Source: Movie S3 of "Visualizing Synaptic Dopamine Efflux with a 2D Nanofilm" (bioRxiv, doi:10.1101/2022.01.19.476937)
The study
The authors grow rat primary midbrain dopamine neurons, co-cultured with cortical neurons, on DopaFilm, a layer of carbon-nanotube sensors on glass whose near-infrared fluorescence increases when dopamine reaches it. They use it to study where and when dopamine is released.

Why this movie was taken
It is the drug half of a before/after pair in an axonal arbor, here with 10 µM tetrodotoxin (TTX), which blocks action potentials; cultures were incubated 10 min before imaging. Neurons carry TH-GFP (marks putative dopamine neurons) and the red-light-activated opsin ChrimsonR. Single panel: green appears to be the TH-GFP image, normally recorded before activity imaging; the overlaid blue-purple to yellow-white colours appear to be the DopaFilm signal (ΔF/F), reporting dopamine at the film, not inside cells. Widefield; clock in seconds, about 0.11 s per frame, about 55 s in all. Scale bar 10 µm. The frames do not print the drug, and whether or when a light stimulus falls within this clip is not stated.

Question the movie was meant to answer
With action potentials blocked, is any DopaFilm signal detected, and if so where, how large and how long-lasting is it?

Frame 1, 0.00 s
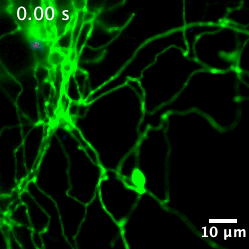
These are the processes of putative dopamine neurons, marked by TH-GFP: a dense, partly out-of-focus bundle fans into thin, branching neurites that carry small swellings, some of them probably release varicosities. One much larger oval swelling, about 5 by 9 µm, could be a small cell body or a swollen neurite. GFP shows where these processes lie, not whether they are active.

In such axons, vesicles are loaded with dopamine by VMAT2. An arriving action potential, carried by voltage-gated sodium channels, opens calcium channels at varicosities, and calcium triggers fusion at a subset of sites. Dopamine then spreads over micrometres until diffusion and the transporter DAT clear it, and DopaFilm beneath reports what reaches it. TTX blocks those sodium channels, so ChrimsonR could still depolarize membrane locally, but spikes should not spread through the arbor. What remains would be spike-independent release, such as spontaneous vesicle fusion.

At this moment the arbor is almost silent: DopaFilm shows no signal along nearly all branches. The exception is a compact spot, 3–4 µm across, beside the blurred mass in the upper bundle. It could be a local release event, but one frame cannot separate that from a sensor or baseline artefact. The few fainter specks, several lying off any labelled process, are probably noise.

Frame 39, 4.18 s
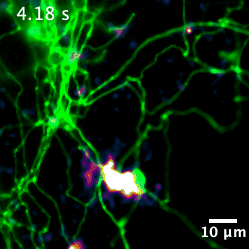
Dopamine very probably escapes here in one large, local burst, though spikes should be blocked. The site is dark at 3.96 s; one 0.11 s frame later DopaFilm is saturated over about 8 µm, and by 4.18 s over a patch about 15 µm long, covering the short neurites between a branch junction and the oval swelling. A weaker halo and a satellite beyond the junction fit dopamine diffusing outward or neighbouring sites joining in.

Most connected branches show only faint specks, so no spike appears to have swept the arbor. So wide a patch makes a single vesicle unlikely; several vesicles or neighbouring sites probably released together, perhaps after local calcium entry, with or without ChrimsonR depolarization. Saturation marks only the display limit, so the amount is unknown. A leaking process or a film disturbance remains possible, and decay should help judge.

Smaller spots, at the lower edge by 2.75 s and beside the thick upper neurite by 3.52 s, preceded the burst and have brightened, so they began independently. The opening spot was gone one frame later, at 0.11 s, so noise or a processing artefact is likelier than release.

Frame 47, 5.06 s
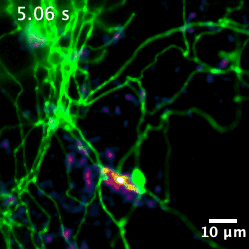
The burst is ending and dopamine is being cleared. The saturated patch starts shrinking by 4.29 s and by 5.06 s is reduced to a core about 3 µm across, within a weaker strip along the short neurite between the junction and the oval swelling. This quick fall argues against a steady leak or lasting film damage and strengthens the case for a transient release. The last core may mark where most dopamine escaped, or where some release continues.

The satellite beyond the junction, centred about 11 µm from the main patch, brightens until about 4.5 s while that patch is already shrinking, then fades too. At the effective spreading rate this study estimates on the film (about 1 × 10⁻⁶ cm²/s), dopamine would need roughly 0.3 s to cover that distance, so spread fits; a second site releasing slightly later fits as well. The same rate should disperse the patch faster than the nearly 1 s it lasts, so slow sensor unbinding or prolonged release probably stretches the signal; DAT's share cannot be separated here.

A separate event lights the blurred upper mass at about 4.5 s and is fading by 5.06 s. The lower-edge and upper-neurite spots fade as well, and connecting branches remain nearly quiet, as expected without spikes.

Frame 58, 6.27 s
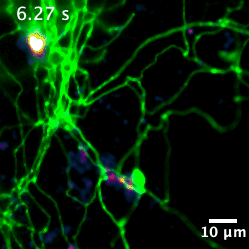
Dopamine release appears to restart at two separate places, with the branches between them almost silent. Beside the blurred upper mass, DopaFilm goes from a faint speck at 6.05 s to a spot with a saturated core about 6 µm across one frame later, at 6.16 s. This is roughly where the 4.5 s event occurred, so the same site may release repeatedly. So fast a rise suggests several vesicles or sites releasing almost together, perhaps after local calcium entry, though something moving at the film could mimic it; the decay will help test this.

The first burst does not decay smoothly. Its patch shrinks to a small core by 5.50 s, then brightens again at 5.83–6.05 s on the side facing the oval swelling, and fades by 6.27 s. A smaller second release is more likely than slow sensor unbinding, which should only prolong a decline. The satellite has nearly gone. Separately timed, local events fit release without propagating spikes.

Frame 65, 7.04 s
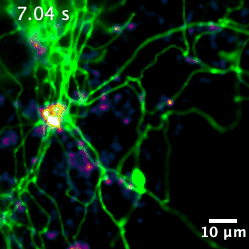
Another cluster of release sites probably fires, now where the upper bundle gathers before fanning into branches. DopaFilm there is only faintly bright until 6.60 s; several separate spots appear by 6.82 s and merge by 7.04 s into a patch about 9 µm across with a saturated core. This stepwise growth suggests neighbouring sites recruited over a few hundred milliseconds, perhaps by shared local calcium or depolarization, though overlapping fibres hide which ones release.

Beside the upper mass, the signal loses most of its strength by 6.60 s while staying in place, favouring transient release over a drifting object. A weak, diffuse patch also appears within about 3 µm of the old satellite, nearer the bundle, while the first burst's patch keeps waning, so this neighbourhood probably has sources of its own rather than receiving only spillover from that burst.

From 6.82 s, weak specks also rise together across much of the arbor, and the lower-edge spot returns. They concentrate on and near labelled processes, while the film in the cell-free corner stays dark, so a baseline shift of the whole film is unlikely. Small releases, some from unlabelled axons, or a shared ChrimsonR depolarization could explain them, so my picture of purely independent events is less secure.

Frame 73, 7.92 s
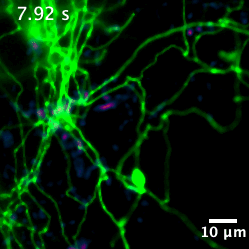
The bundle's release burst ends, and dopamine is cleared within about 0.8 s, much as after the first large burst. DopaFilm stays saturated where the bundle gathers until 7.15 s, splits into two bright cores by 7.37 s, and leaves only weak traces by 7.92 s. The two cores suggest at least two release sources, previously blended by spread or saturation.

Other sites peak later. The root of the paired branches, roughly 12 µm away, is brightest near 7.37 s, as is a renewed signal beside the upper mass. A spike would cross these distances in milliseconds. Dopamine spreading from the bundle could reach the root in about 0.3 s, so its lateness alone does not exclude spillover, but its separate maximum, with a dimmer gap between, makes local release more likely.

The widespread specks recede too, making a lasting baseline shift less likely. They rose together near labelled processes while cell-free film stayed dark, so a shared, transient depolarization fits better than a focus change of the whole field. An elongated signal persists between labelled branches, perhaps from an unlabelled axon.

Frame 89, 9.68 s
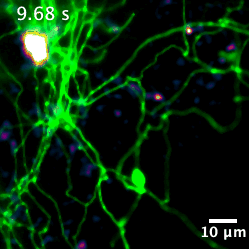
The upper mass probably releases its largest dopamine burst so far, at a site that lit up at about 4.5, 6.2 and 7.3 s. DopaFilm shows nothing clear there at 8.80 s, a small bright spot at 9.02–9.35 s, then saturation that starts at 9.57 s and by 9.68 s covers about 7 by 10 µm within a wider halo. A small release that abruptly recruits many vesicles would fit this sequence, perhaps through local calcium entry. The blurred GFP mass could include cell bodies or dendrites, which release dopamine in other preparations, but motion of this thick mass against the film could also mimic a surge.

The gathering bundle reactivates more weakly, brightening at 8.80–9.35 s and fading as the upper mass surges, so the two sites do not share one spike-like event.

Faint specks rise and fall together twice across arbor regions tens of micrometres apart, near 8.25 and 9.13–9.35 s. Cell-free film stays dark both times, which argues against a flicker of the whole film. A weak, shared rise in release, perhaps from a common depolarization, is plausible, though a focus change acting only where processes touch the film cannot be excluded.

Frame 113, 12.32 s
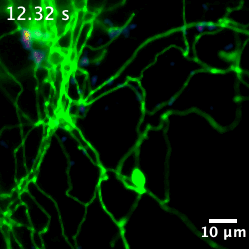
The upper mass probably keeps releasing dopamine for more than 2 s, in repeated pulses, before the signal drops sharply. Its DopaFilm patch shrinks by 10.12 s, regrows by 10.56 s with an arm reaching across the adjoining fibres, then contracts to a small core by 11.44 s. By 11.88 s a second bright core has appeared a few micrometres away, suggesting at least two sources within what looked like one site. Both drop to weak remnants by 12.32 s. Because the signal can fall this far within 0.44 s, slow sensor unbinding alone cannot explain its persistence; renewed release, perhaps sustained by local calcium, is more likely. Shifting contact between this thick mass and the film remains possible, and a still GFP image would not reveal it.

The gathering bundle adds a small focus at 10.12–10.56 s, which is fading by about 11.00 s. Weak specks spread briefly near the labelled processes around 10.8–11.1 s, again sparing cell-free film, but the end of the interval is quiet across most of the arbor, with no sign of a spreading spike.

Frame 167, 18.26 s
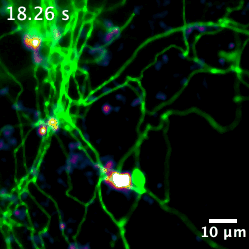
A few fixed sites probably release dopamine over and over, at their own times, which fits spike-independent release. At the upper mass the low at 12.32 s is only a momentary dip: DopaFilm is saturated again by 12.43 s, stays so at 12.76–13.09 s, is still bright at 14.30 s and almost dark by 15.29 s, so this site was active for about 5 s with hardly a break. The arbor is then nearly silent until the gathering bundle saturates within one frame at 17.05 s. The upper mass resumes at 17.71 s. At 18.26 s the first burst's site beside the oval swelling saturates again, also within one frame, after 12 s without a burst, as the bundle fades to two cores about 5 µm apart.

This recurrence in place suggests stable release machinery, perhaps driven by repeated local calcium rises with vesicle refilling between them. Locally sensitive film or shifting contact could also favour the same spots.

The three onsets are staggered over about 1.2 s, far too slow for one spike. Weak specks do rise together near labelled processes around 18.1 s, so a slower shared depolarization, or unlabelled axons, may add a common component to these otherwise separate bursts.

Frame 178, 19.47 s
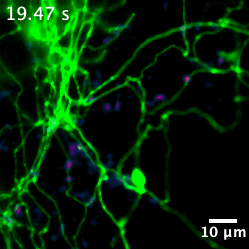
Dopamine is cleared from all three large sites, and this time the burst beside the oval swelling declines without the rebound seen after the first one. Its DopaFilm patch, saturated until 18.48 s, contracts to a small saturated core by 18.70 s, loses saturation by 18.92 s and is almost gone by 19.47 s. Diffusion, DAT uptake and sensor unbinding could all contribute to this roughly one-second decline.

The upper mass and the bundle's cores dim sooner, becoming weak by 18.70–18.92 s. Their overlap with the burst leaves a partly shared trigger possible.

A thin neurite between bundle and junction probably joins in: at 18.48 s a focus appears with a strip about 11 µm long running along it to the junction. The strip follows the neurite, so several sites along it may be releasing, perhaps through a short-range, spike-independent depolarization or calcium spread. The focus dims, then flares again at 19.03 s after the strip has largely faded, suggesting its own release source. The remaining scattered specks are too weak and changeable to count.

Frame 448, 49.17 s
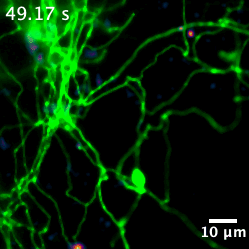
Dopamine probably keeps escaping in large, local bursts through these 30 s, each confined to one site or two neighbours while most of the arbor stays dark. A new site fires first: at 19.80–19.91 s DopaFilm saturates around the far stretch of the thick upper neurite, within a patch about 12 by 15 µm that lasts roughly 1 s. The site beside the oval swelling bursts again at 26.5 and 47.5 s, centred within about 3 µm of its earlier bursts, so it can fire again after pauses of about 8 to 21 s. The upper mass fires near 31.9, 33.1 and 41.7–42.5 s.

The root of the paired branches, only modestly active before, jumps from dark at 36.85 s to a patch about 10 by 16 µm at 37.07 s. The gathering bundle joins from 37.3 s with its own later maximum near 37.7 s, which favours recruitment of neighbouring release over spillover alone.

These bursts mostly rise within 0.1–0.3 s and last 0.3–1.2 s at half height. By 49.17 s only small spots remain, at the lower edge, beside the thick upper neurite where spots sat before, and faintly on the thin neurite and upper mass. Recurrence without arbor-wide spread again fits release without spikes, although shared depolarization of neighbours remains possible.

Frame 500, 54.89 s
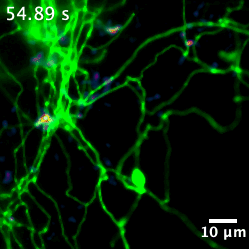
Large dopamine bursts probably continue to the end, so the quiet at 49.17 s was a pause. At the upper mass, DopaFilm is bright but hardly saturated at 50.16–51.04 s, weaker at 52.03 s, bright again at 53.02–53.35 s and dark by 53.90 s, when a site several micrometres away is active. The gathering bundle is nearly dark at 53.90 s, then bursts on one flank: saturated by 54.12 s, it spans about 8 by 11 µm at 54.23 s and has shrunk to an unsaturated patch about 6 µm wide by 54.89 s.

The spot beside the thick upper neurite is gone by 50.16 s; the one at 54.89 s lies about 3.2 µm away, farther than the earlier spots lay from one another, so it is probably a neighbouring site. Weaker signal lasts about 3 s along the paired branches, perhaps from scattered small releases.

With spikes presumably blocked, DopaFilm still reports local signals, from about 3 to 15 µm across and lasting from under a second to a few seconds. Spike-independent vesicle release fits best, but film artefacts and the effect of TTX need the paired recording to judge.

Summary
In dopamine axons, an action potential normally opens calcium channels at varicosities, calcium makes vesicles fuse, and diffusion and DAT clear the dopamine. TTX should block spikes, so only local release should remain, and the large DopaFilm bursts are indeed patchy and separately timed. The arbor is almost silent until 3.96 s. A patch about 15 µm long then lights beside the oval swelling within 0.2 s, largely shrinks by 5.06 s, and partly revives at 5.83–6.05 s. The upper mass lights at 6.16 s, the gathering bundle at about 7 s, and the upper mass then stays active from about 9.5 to 14.5 s with one momentary dip. Bundle (17.05 s), upper mass (17.71 s) and oval site (18.26 s) fire in turn. Later bursts appear at the far thick neurite (19.9 s), the oval site (26.5 and 47.5 s), the upper mass (31.9, 33.1, about 42 and 50–53 s), the root of the paired branches with the bundle (37 s), and the bundle (54.1 s). Recurrence suggests stable local release sites, but local film sensitivity or contact changes could also favour the same places.

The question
Yes, signal is detected with action potentials blocked, at discrete places recurring through all 55 s. Patches span about 3–15 µm, and most bursts last 0.3–1.3 s at half height; only the upper mass stays active for seconds. The paired recording of the same field before TTX (Movie S2) looks very different: two events, at about 18.8 and 33.3 s, light nearly the whole arbor within 0.1–0.3 s, last 2.5–4 s at half height and cover more than half the field, against at most about 5% at any moment here. So what disappears is the arbor-wide, synchronous, long event, as expected if spikes carried it; what remains is local and brief. Size is not answered: neither clip gives a ΔF/F scale and the display scales may differ. Whether light triggered any event is not stated. Other work supports spike-independent dopamine release: in midbrain slices its frequency does not fall in TTX or low calcium (PMC13420364), so local calcium as the trigger here is only a guess.

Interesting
First, the site beside the oval swelling bursts at about 4, 18.3, 26.5 and 47.5 s, always within about 3 µm, with irregular gaps. It could be a release hotspot that recovers between events. I am confident of the recurrence, less of the cause. Testing: image calcium together with DopaFilm, remove calcium, then stain for release-site proteins such as RIM and bassoon. Spontaneous somatodendritic release does not need RIM (PMC6754207), so RIM may not mark such sites.

Second, the blurred upper mass is the most persistently active site, and it also lights locally before TTX between the arbor-wide events. It may include cell bodies or dendrites releasing dopamine, but movement against the film could mimic this. My confidence is low. Testing: stain for MAP2, image TH-GFP live alongside DopaFilm, and deplete vesicular dopamine with reserpine.

Third, large and weak signals behave differently. Across five large sites, bursts overlap no more than chance would give, apart from the neighbouring bundle and paired root. Yet weak specks rise and fall together across arbor regions tens of micrometres apart, and the cell-free film stays dark. A shared subthreshold depolarization, through ChrimsonR or cortical glutamate, could do this; so could focus changes where processes touch the film. My confidence is moderate in the pattern, low in the cause. Testing: record the light pulses, block glutamate receptors, and image a reference dye for focus.

